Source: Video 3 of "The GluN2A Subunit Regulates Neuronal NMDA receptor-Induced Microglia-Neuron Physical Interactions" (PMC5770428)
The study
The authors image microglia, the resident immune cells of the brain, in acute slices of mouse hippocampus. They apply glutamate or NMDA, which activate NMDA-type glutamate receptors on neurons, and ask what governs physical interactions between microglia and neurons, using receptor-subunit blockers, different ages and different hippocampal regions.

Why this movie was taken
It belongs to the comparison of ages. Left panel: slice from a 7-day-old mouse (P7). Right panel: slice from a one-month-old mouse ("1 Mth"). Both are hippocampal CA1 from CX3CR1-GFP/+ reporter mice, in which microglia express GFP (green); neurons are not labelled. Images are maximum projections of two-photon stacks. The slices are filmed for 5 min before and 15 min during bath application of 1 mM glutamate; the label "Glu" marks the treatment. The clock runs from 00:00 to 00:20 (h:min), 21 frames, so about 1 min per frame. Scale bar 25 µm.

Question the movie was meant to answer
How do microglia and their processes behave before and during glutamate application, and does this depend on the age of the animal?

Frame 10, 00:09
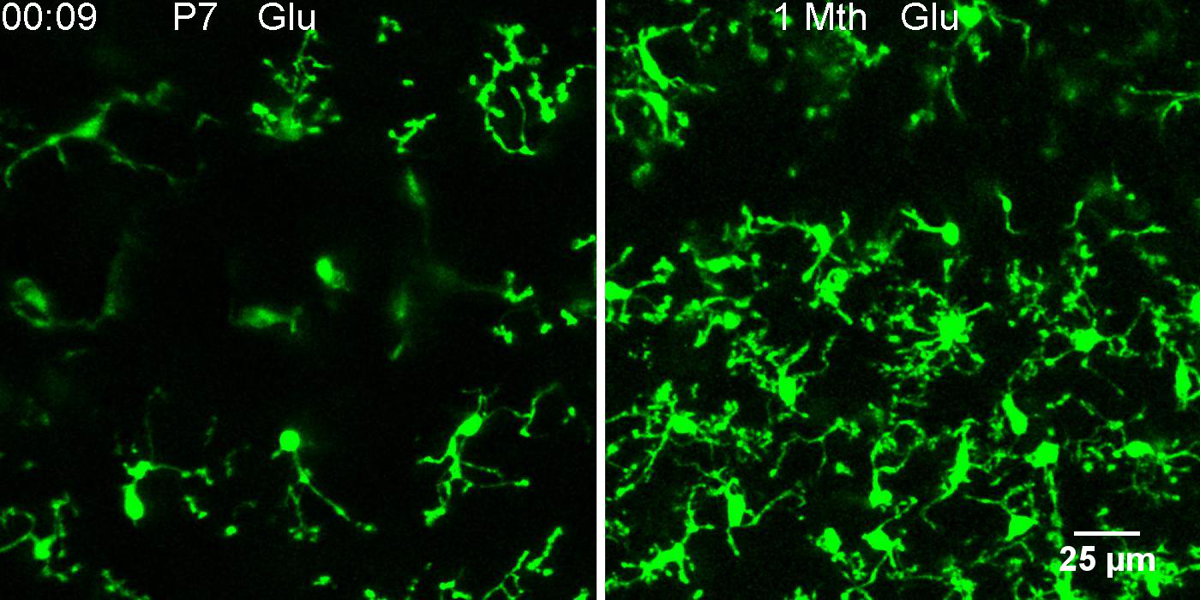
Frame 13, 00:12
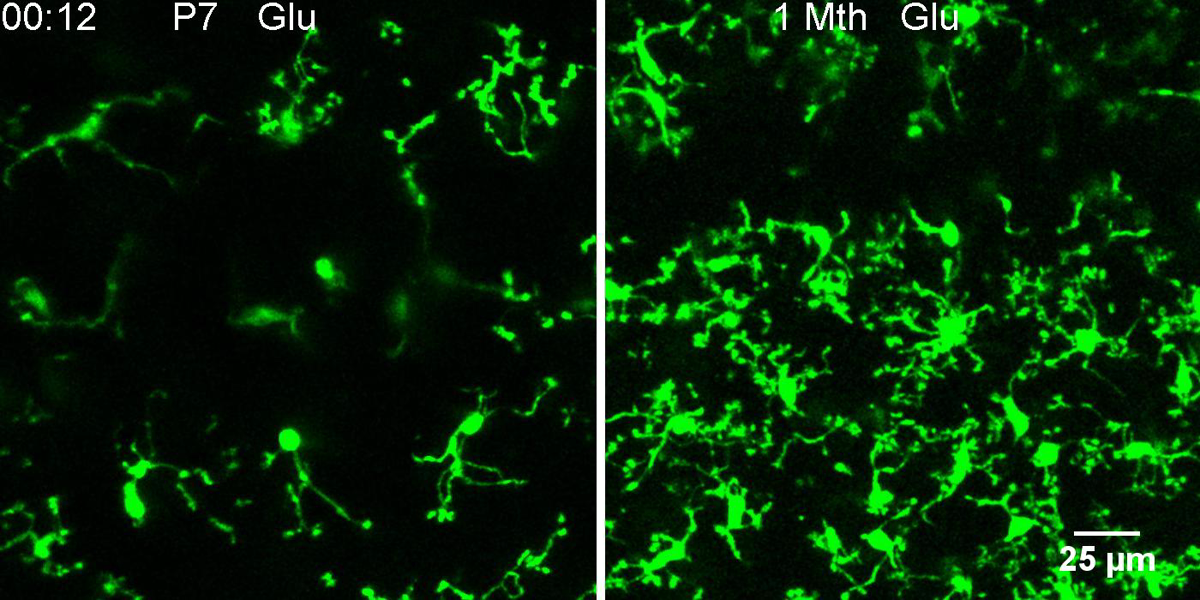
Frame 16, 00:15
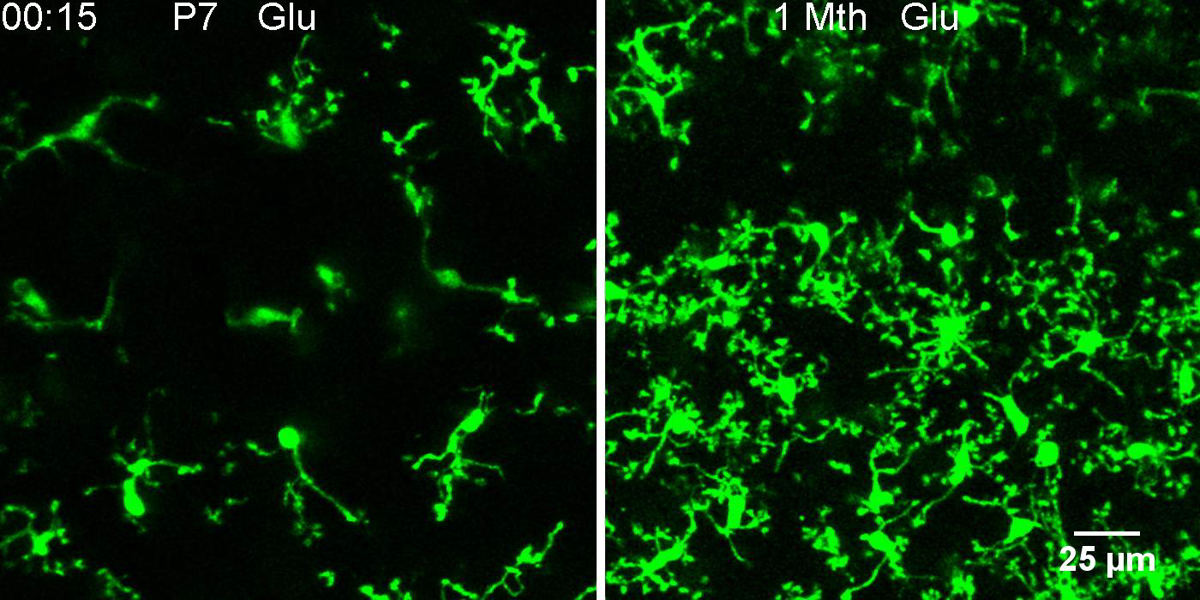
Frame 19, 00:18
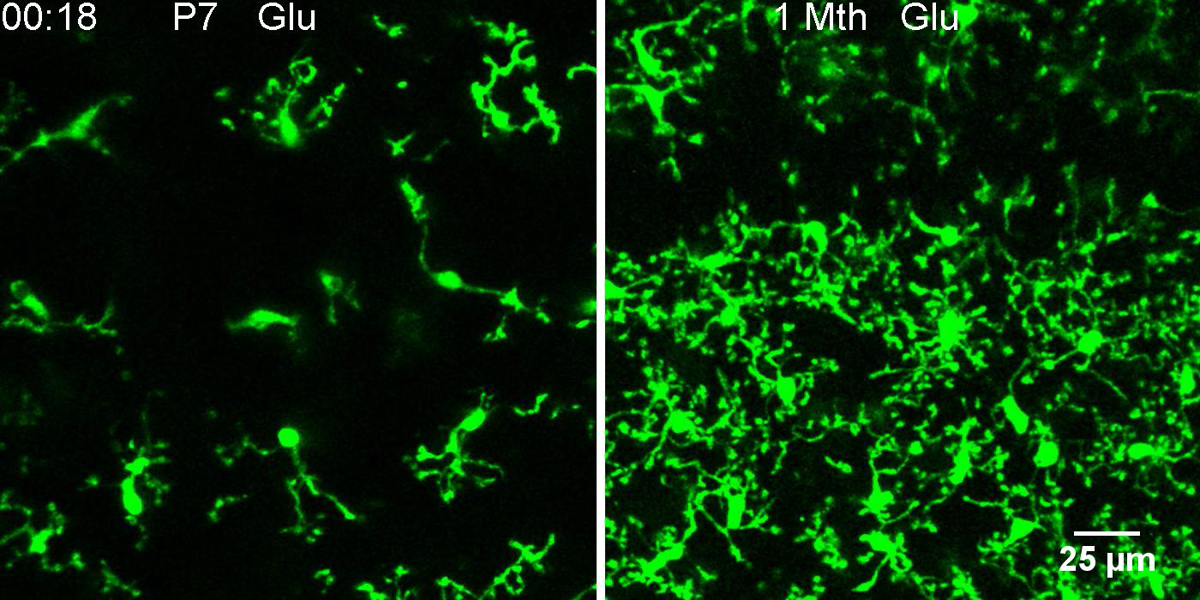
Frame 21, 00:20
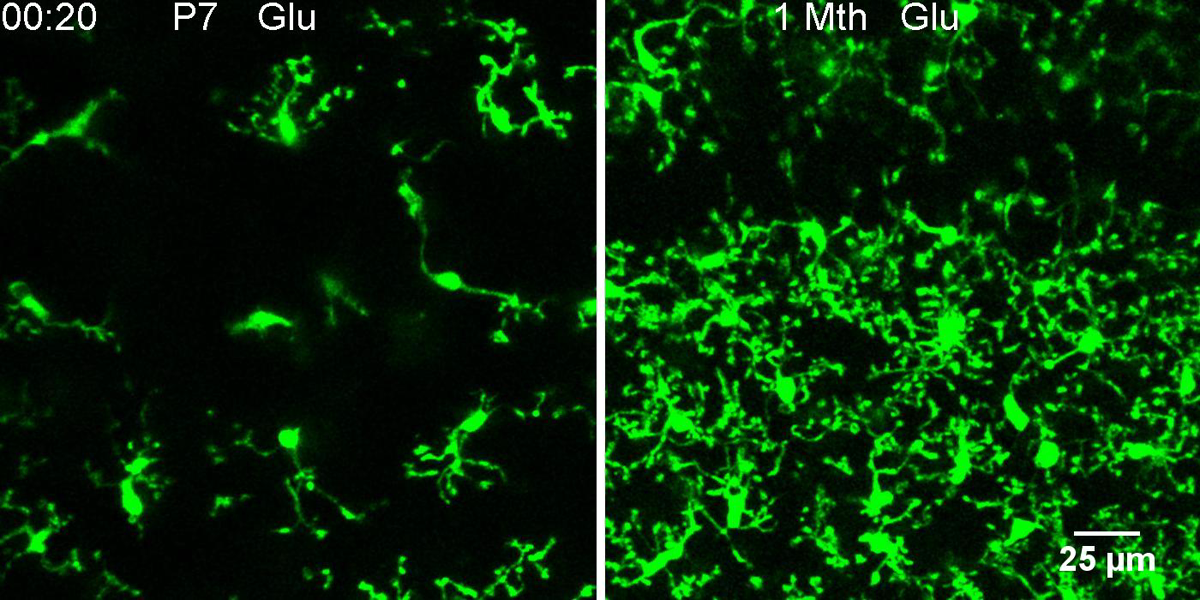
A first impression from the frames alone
Cells at both ages exchange long branches for compact tufts near the soma. Frames: the P7 lower-left cell loses long side branches while building a dense tuft beside its soma. In the same period the one-month cell replaces looping and straight processes with a stack of short finger-like branchlets. The notes stress that P7 lacks net expansion, but this similar change of form suggests that some immature cells may reorganise their arbor without enlarging it. Inference: redistribution of branches and net growth may be separable parts of the response, with only the second needing maturity. These are few cells, and spontaneous turnover could produce the same shapes.

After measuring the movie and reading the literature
One newborn microglia swaps side branch for tuft
During glutamate one of seven measured microglia in the 7-day-old slice drew back a right-hand branch, which had itself just grown, and sprouted short branches beside its body, while the one-month cell grew at both short and long range; the movie shows no shared change of shape at both ages and cannot say whether glutamate caused the one clear event.

What is missing comes first: no vehicle-treated P7 slice and no 3D stack are available, so neither the cause nor true branch length can be tested. The tests that could be run do not support a shared response at both ages.

At P7, the lower-left microglia carries a forked branch to its right. Its far part swells during early glutamate, then from frame 14 shortens with a bright tip, while short protrusions appear between branch node and soma. In the right-hand box, near-soma area rises from 12-23 to about 50 µm² and far area falls from a peak of 45 at frame 13 to 2-22 in frames 18-21; three thresholds agree. The soma core is constant. The swap is real in projection, but one-sided. In a 90° sector the far area is 17 before drug, 41 at the peak and 21 late, so much of what is lost had only just been gained, and the whole far ring rises 46%.

The one-month bushy cell does not exchange. A loop is replaced by fingers while a long left process lengthens; near area rises 27% and far area 63%, and 0 of 5 one-month cells has an inward-swap sector. This is the outgrowth the paper already reports.

Only 1 of 7 P7 cells doubles its near area; the other six lie between -22% and +17%. With NMDA at P7, 0 of 5 soma tracks reach 1.5, and several cells move toward smoother, longer arms. Small inward swaps appear inside the pre-drug period of that movie in 3 of 6 cells, and outward swaps in 2 of 6. In the glutamate movie's late comparison each occurs in 1 of 7. That is the pattern of turnover. Two results go the other way: the glutamate movie's pre-drug window has no swap (0 of 7), and the sector test just misses the visible lower-left event, so it is not sensitive.

Focus is a confounder: during the same frames one P7 soma fades and another sharpens, and only x-y drift was corrected.

Best reading: branch turnover in one immature cell, with some change at the edge of the stack. A glutamate effect stays possible: timing follows by about 8 min, and in dentate gyrus with glutamate 4 of 9 tracks gain near area.

Figure 3 plots absence of net extension at P7, not arbor shape. Constant extension and retraction, separable from directed outgrowth, is known (PMC5783715). What is left as new is one event in one cell.

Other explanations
(1) Focus drift or branches leaving the imaged depth: contributor about 40%, sole cause about 10%. FOR: in the P7 panel one soma fades (peak 253 at frame 13 to 124 at frame 21) and another sharpens (32 to 115) over the tuft interval; only x-y registration of maximum projections is described. AGAINST: LL soma core constant, branch shortens with a bright tip.
(2) Glutamate-evoked proximal reorganisation without growth: about 7%. FOR: starts at frames 14-15, about 8 min after the label; in dentate gyrus with glutamate 4 of 9 soma tracks reach a near ratio of 1.5, 1 of 9 also losing far area, against 0 of 13 with NMDA. AGAINST: 1 of 7 P7 cells clearly; in the automatic P7 set 4 of 13 tracks reach 1.5, but two are LL's soma and branch node, and only 1 of 13 (UL) also loses far area; UL's inward sectors were already present for frames 4-6 v 11-13, and a different pick of UL gave -22% near, +23% far. In CA1 with glutamate 2 of 20, and with NVP plus NMDA 1 of 16, also reach 1.5.
(3) Weak net growth at P7: about 15% for a real part. FOR: area above threshold 0.062 to 0.079, LL arbor grows. AGAINST: drift; paper's P7 index stays near 1.1.
(4) Saturation or brightening as sole cause: about 5%; three thresholds agree.

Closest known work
Nearest opened: PMC5783715 (Madry 2018, passages): microglia constantly extend and retract processes; surveillance and ramification (THIK-1) are separable from P2Y12-directed outgrowth, mostly in P12 rat slices. Same: branch turnover, and two separable modes. Differs: no glutamate-by-age contrast and no branch-for-tuft swap in the passages read. What is left as new: one P7 cell with one one-sided swap during glutamate, cause untested. PMC5770428 (source, opened): same movie, net area only. PMC3026789 (opened, passages; retina): AMPA and kainate enlarge arbors, NMDA has little effect, and 1 mM glutamate did not result in significant morphological changes; other tissue. PMC5237828 (listing only, a check, not opened): glutamate-evoked process convergence, a different event. Searches in checks found no report of the swap at P7; the word search also missed known papers, so this is weak evidence.

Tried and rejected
Connected-component reach jumps between 14 and 32 µm as thin necks cross threshold. A branch-tip tracer stopped at the neck even where the branch is visible, so the retraction rests on sector area and frames. The first automatic cell finder accepted fragments, gave a nan median and ratios up to 18; replaced by a soma filter that still counts LL twice. The first sector script returned nothing and was rewritten; its 90° sectors narrowly miss LL, so it estimates turnover but is not a sensitive detector. Scale 0.385 corrected to 0.44 µm/px.

